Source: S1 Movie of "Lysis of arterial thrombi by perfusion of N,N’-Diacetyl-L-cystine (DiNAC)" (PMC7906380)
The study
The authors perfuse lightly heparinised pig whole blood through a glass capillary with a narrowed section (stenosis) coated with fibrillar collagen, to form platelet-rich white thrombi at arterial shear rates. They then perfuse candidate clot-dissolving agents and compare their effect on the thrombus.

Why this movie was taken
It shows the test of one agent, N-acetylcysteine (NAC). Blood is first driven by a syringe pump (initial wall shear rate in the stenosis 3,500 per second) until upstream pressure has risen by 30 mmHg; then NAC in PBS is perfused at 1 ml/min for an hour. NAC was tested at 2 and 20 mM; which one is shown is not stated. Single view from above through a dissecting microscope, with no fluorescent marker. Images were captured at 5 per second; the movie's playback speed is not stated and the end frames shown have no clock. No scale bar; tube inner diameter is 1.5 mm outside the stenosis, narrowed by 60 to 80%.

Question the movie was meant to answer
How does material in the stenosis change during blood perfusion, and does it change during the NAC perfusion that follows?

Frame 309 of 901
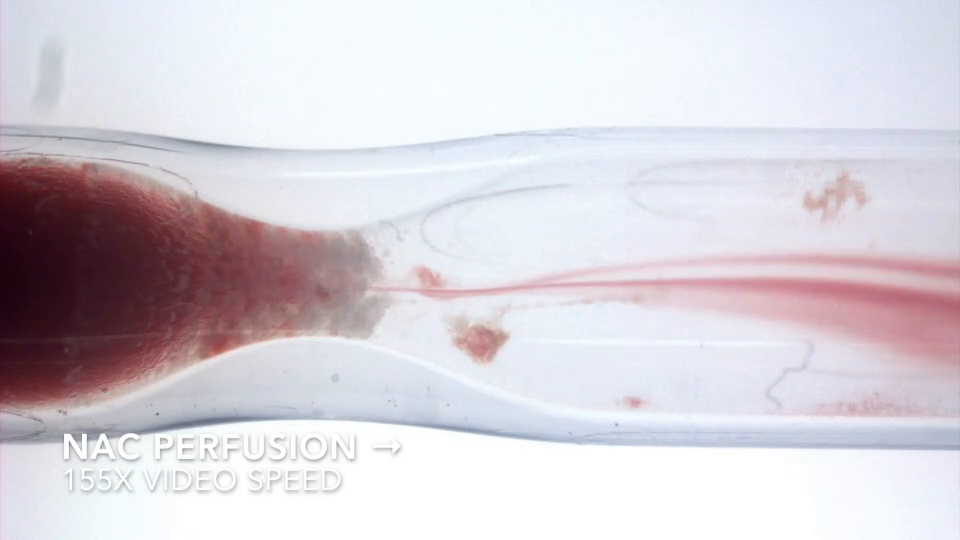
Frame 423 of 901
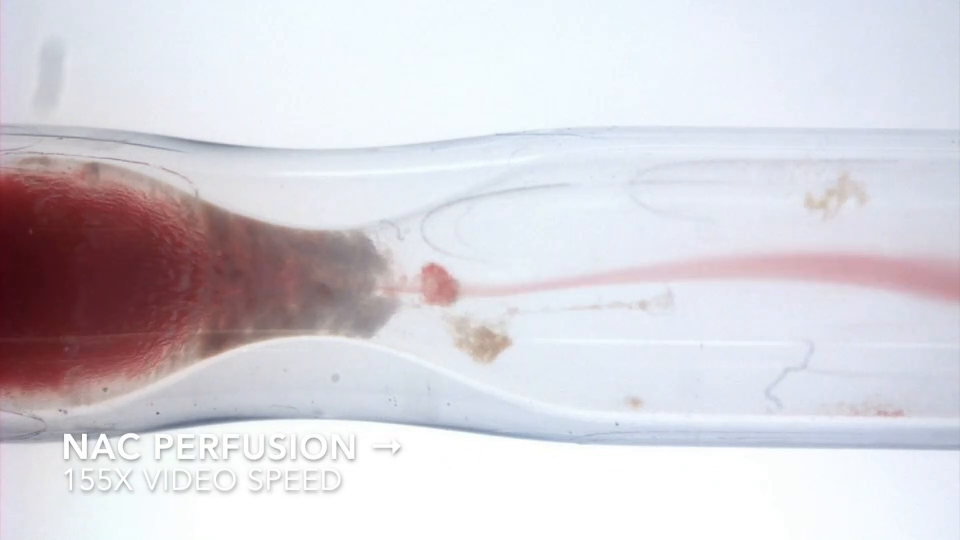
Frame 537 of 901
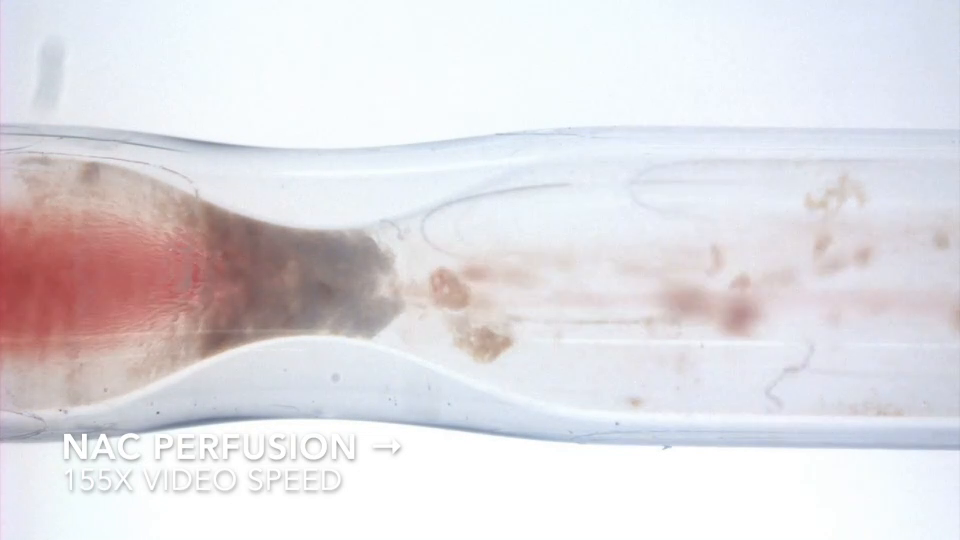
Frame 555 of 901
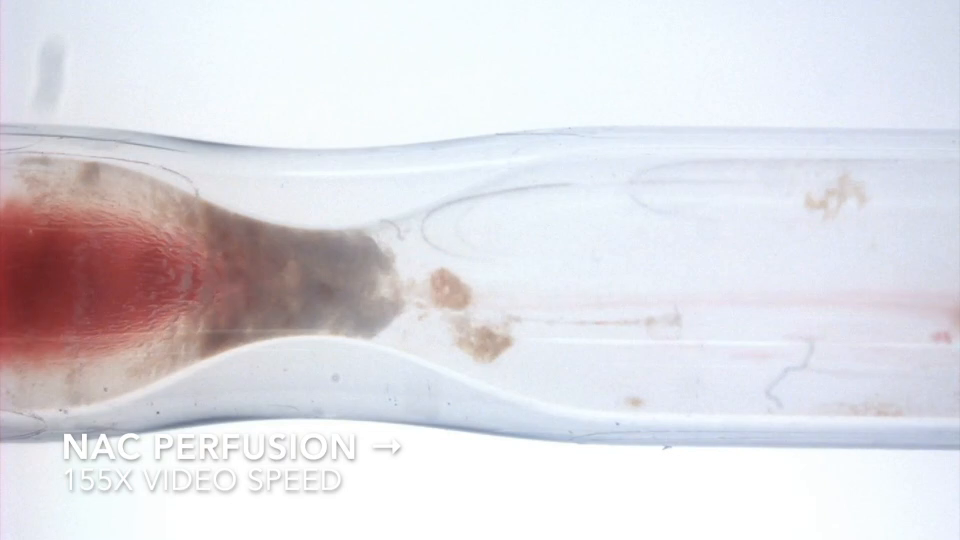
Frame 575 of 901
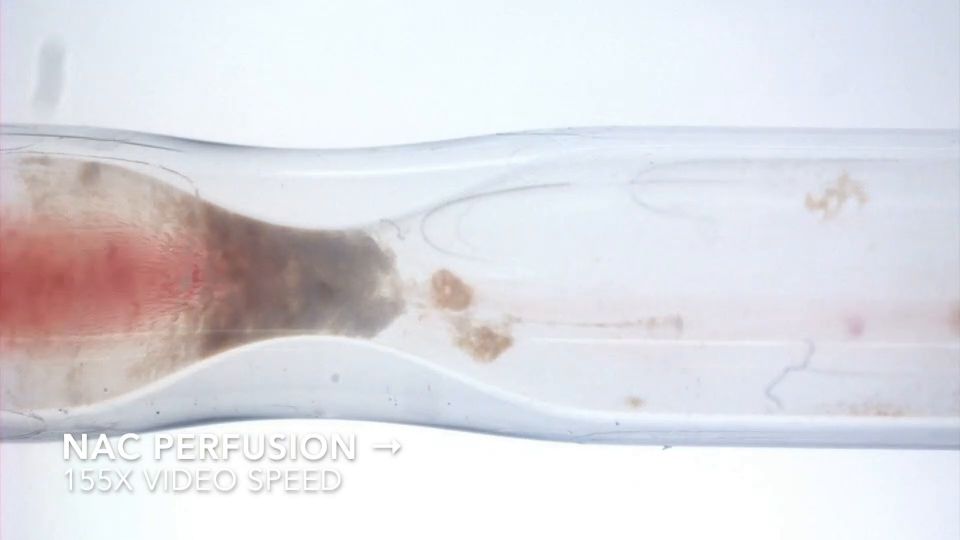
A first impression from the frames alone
Colour change starts at both ends of the plug and reaches the middle last. Seen: the downstream end is already grey at 309 while the mid-throat is pink-red. A grey-brown band then appears at the upstream shoulder at about 335-361. Pink patches between them persist to about 423-463, by when most of the core is grey-brown. Inference: this may mark perfusate entering from the plug's exposed surfaces, by slow permeation or diffusion. If so, the movie contains a label-free estimate of how long a small solute needs to reach the core. Alternatively, red cells trapped in the middle may simply wash out last.

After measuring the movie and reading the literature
NAC darkens the clot, its middle slightly last
In one movie, a platelet clot perfused with N-acetylcysteine turned from pink to grey-brown by gaining darkness, with its middle trailing most places nearer the ends by up to about two and a half minutes; four movies with buffer or other agents lack this darkening, and why the middle lags is untested.

What would decide the reader's idea could not be run: a tracer dye, a neutralised or pH-matched NAC control, or a second NAC movie. Everything about order rests on one plug.

The firmest result is the darkening. Between frames 271 and 423 the downstream end gains about 0.10/0.07/0.07 absorbance in red/green/blue; the mid-throat gains 0.08 in red and almost none in green. Losing red cells cannot do that. Glass and position are stable. In 4 of 4 comparable movies (PBS, tPA, ADAMTS13, abciximab) red absorbance is flat or falls; the largest creep is about 0.007, in abciximab. The DiNAC clot lyses and cannot be compared.

The order is weaker. With red blood subtracted, all 12 middle tiles half-darken (310-335) after the shoulder tile x=224 (305-307) and downstream tile x=332 (303-307) of their own strip, by 3-32 frames, about 0.3-2.8 minutes at an assumed 30 frames/s. But only 6 of 12 lag the downstream face at x=368, and 10 of 12 lag x=236. By absolute colour ratio the change runs simply from downstream to upstream, shoulder last, and the shoulder barely gains red absorbance. So "downstream first" and "pink middle persists" hold in part; a separate front entering at the shoulder is not secure.

Timing looks mostly like arrival: 20% onset is about 285-305 in most tiles, soon after the tube downstream clears of blood at 257-271. One exposed, detached clump changes at 299, with the plug ends. A second, lodged in the blood jet, changes only at 473; either jet blood masks it or the reaction is slow without any depth. An open bore also carries a jet through the plug, so distance from the ends is not penetration distance. Rise times exceed the lag, so diffusion, permeation, uneven red-cell content and reaction rate cannot be separated.

Chemistry is inferred: precipitation (near-neutral gain) plus browned haemoglobin (red-only gain). Acid is possible, as 20 mM DiNAC was about pH 2, but NAC pH is unreported and 2 mM NAC also darkened a plug in Fig 2C.

The paper's Fig 2C-D show the dark endpoint; I found no comment on it. It plots area only, rising to about 1.13 with 20 mM NAC; darkening might bias that hand count (inference). The nearest opened outside paper, PMC3681659, treats protein transport in fibrin, not this colour change. Value: mainly a caution about judging clot area by eye, and only a loose upper limit on penetration delay.

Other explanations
(Overlapping causes; odds are for each as the main control of the order.)
1) Diffusion or permeation from both ends, the reader's reading: about 15%. For: 12 of 12 middle tiles lag x=224 and x=332. Against: only 6 of 12 lag the downstream face x=368; absolute R/G runs one way; an open bore carries a red jet through the plug, so end distance is not penetration distance; one exposed clump shares the ends' timing. My arithmetic with an assumed D of 7e-10 m2/s gives about 160 s to the centre of a 0.55 mm half-length and about 5-20 s for 0.1-0.2 mm, so the lag cannot choose. Tissue 20-80% rise (about 35-70 frames) exceeds the lag.
2) Trapped red cells wash out last: about 10% for the darkening, but contributes to pink patches and R/G order. For: redness also falls in PBS (R/G 0.62 to 0.84). Against: washout cannot raise red absorbance.
3) Overlying blood distorts the shoulder: contributes; fast redness fluctuations correlate with upstream lumen blood at r=0.76 (x=150), 0.58 (x=210), 0.25 (x=240), about zero beyond (rough window including glass).
4) Uneven reaction rate or red-cell content: about 20%; supported by the slow jet clump; not excluded.
5) Exposure, drift or splice artefact: about 3%; checks.

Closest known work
Nearest opened: PMC7906380 (source): stills in Fig 2C-D show the darkened NAC plug but do not describe it; left as new: the darkening is measured as gained absorbance, its timing, its absence in four other movies, and a weak middle lag in one plug.
PMC3681659 (opened by passages): protein diffusion and permeation in fibrin networks and thrombus models; mentions work on limited entry of dextran and albumin into dense thrombus cores. Same theme; differs in solute, scale, fluorescence, no colour reaction.
PMC9598195 (abstract only): thiols acting on hemin/hematin in red-cell hemolysates; related chemistry, no thrombus.
PMC13404811 (abstract only): NAC in stored whole blood.
PMC7596481 (abstract only): growth and shrinkage of high-shear thrombi.
The searches were not exhaustive.

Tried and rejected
First windows included glass; redone (32, 37). R/G timing alone rejected: residual blood shifts it and PBS shows a slow rise too (33). Raw A_R timing at the shoulder rejected: falling overlying blood truncates it; replaced by red-blood-subtracted absorbance at three factors (37). Jet clump is a poor arrival control (arrives late, lies in the blood jet), but its late change is kept as evidence against. DiNAC window contaminated. Upper-right clump readings were mispositioned in a check and cut off; not used. Front-law fit not attempted: change near-synchronous. The earlier implication that poor NAC lysis is not a penetration failure was dropped as untested.

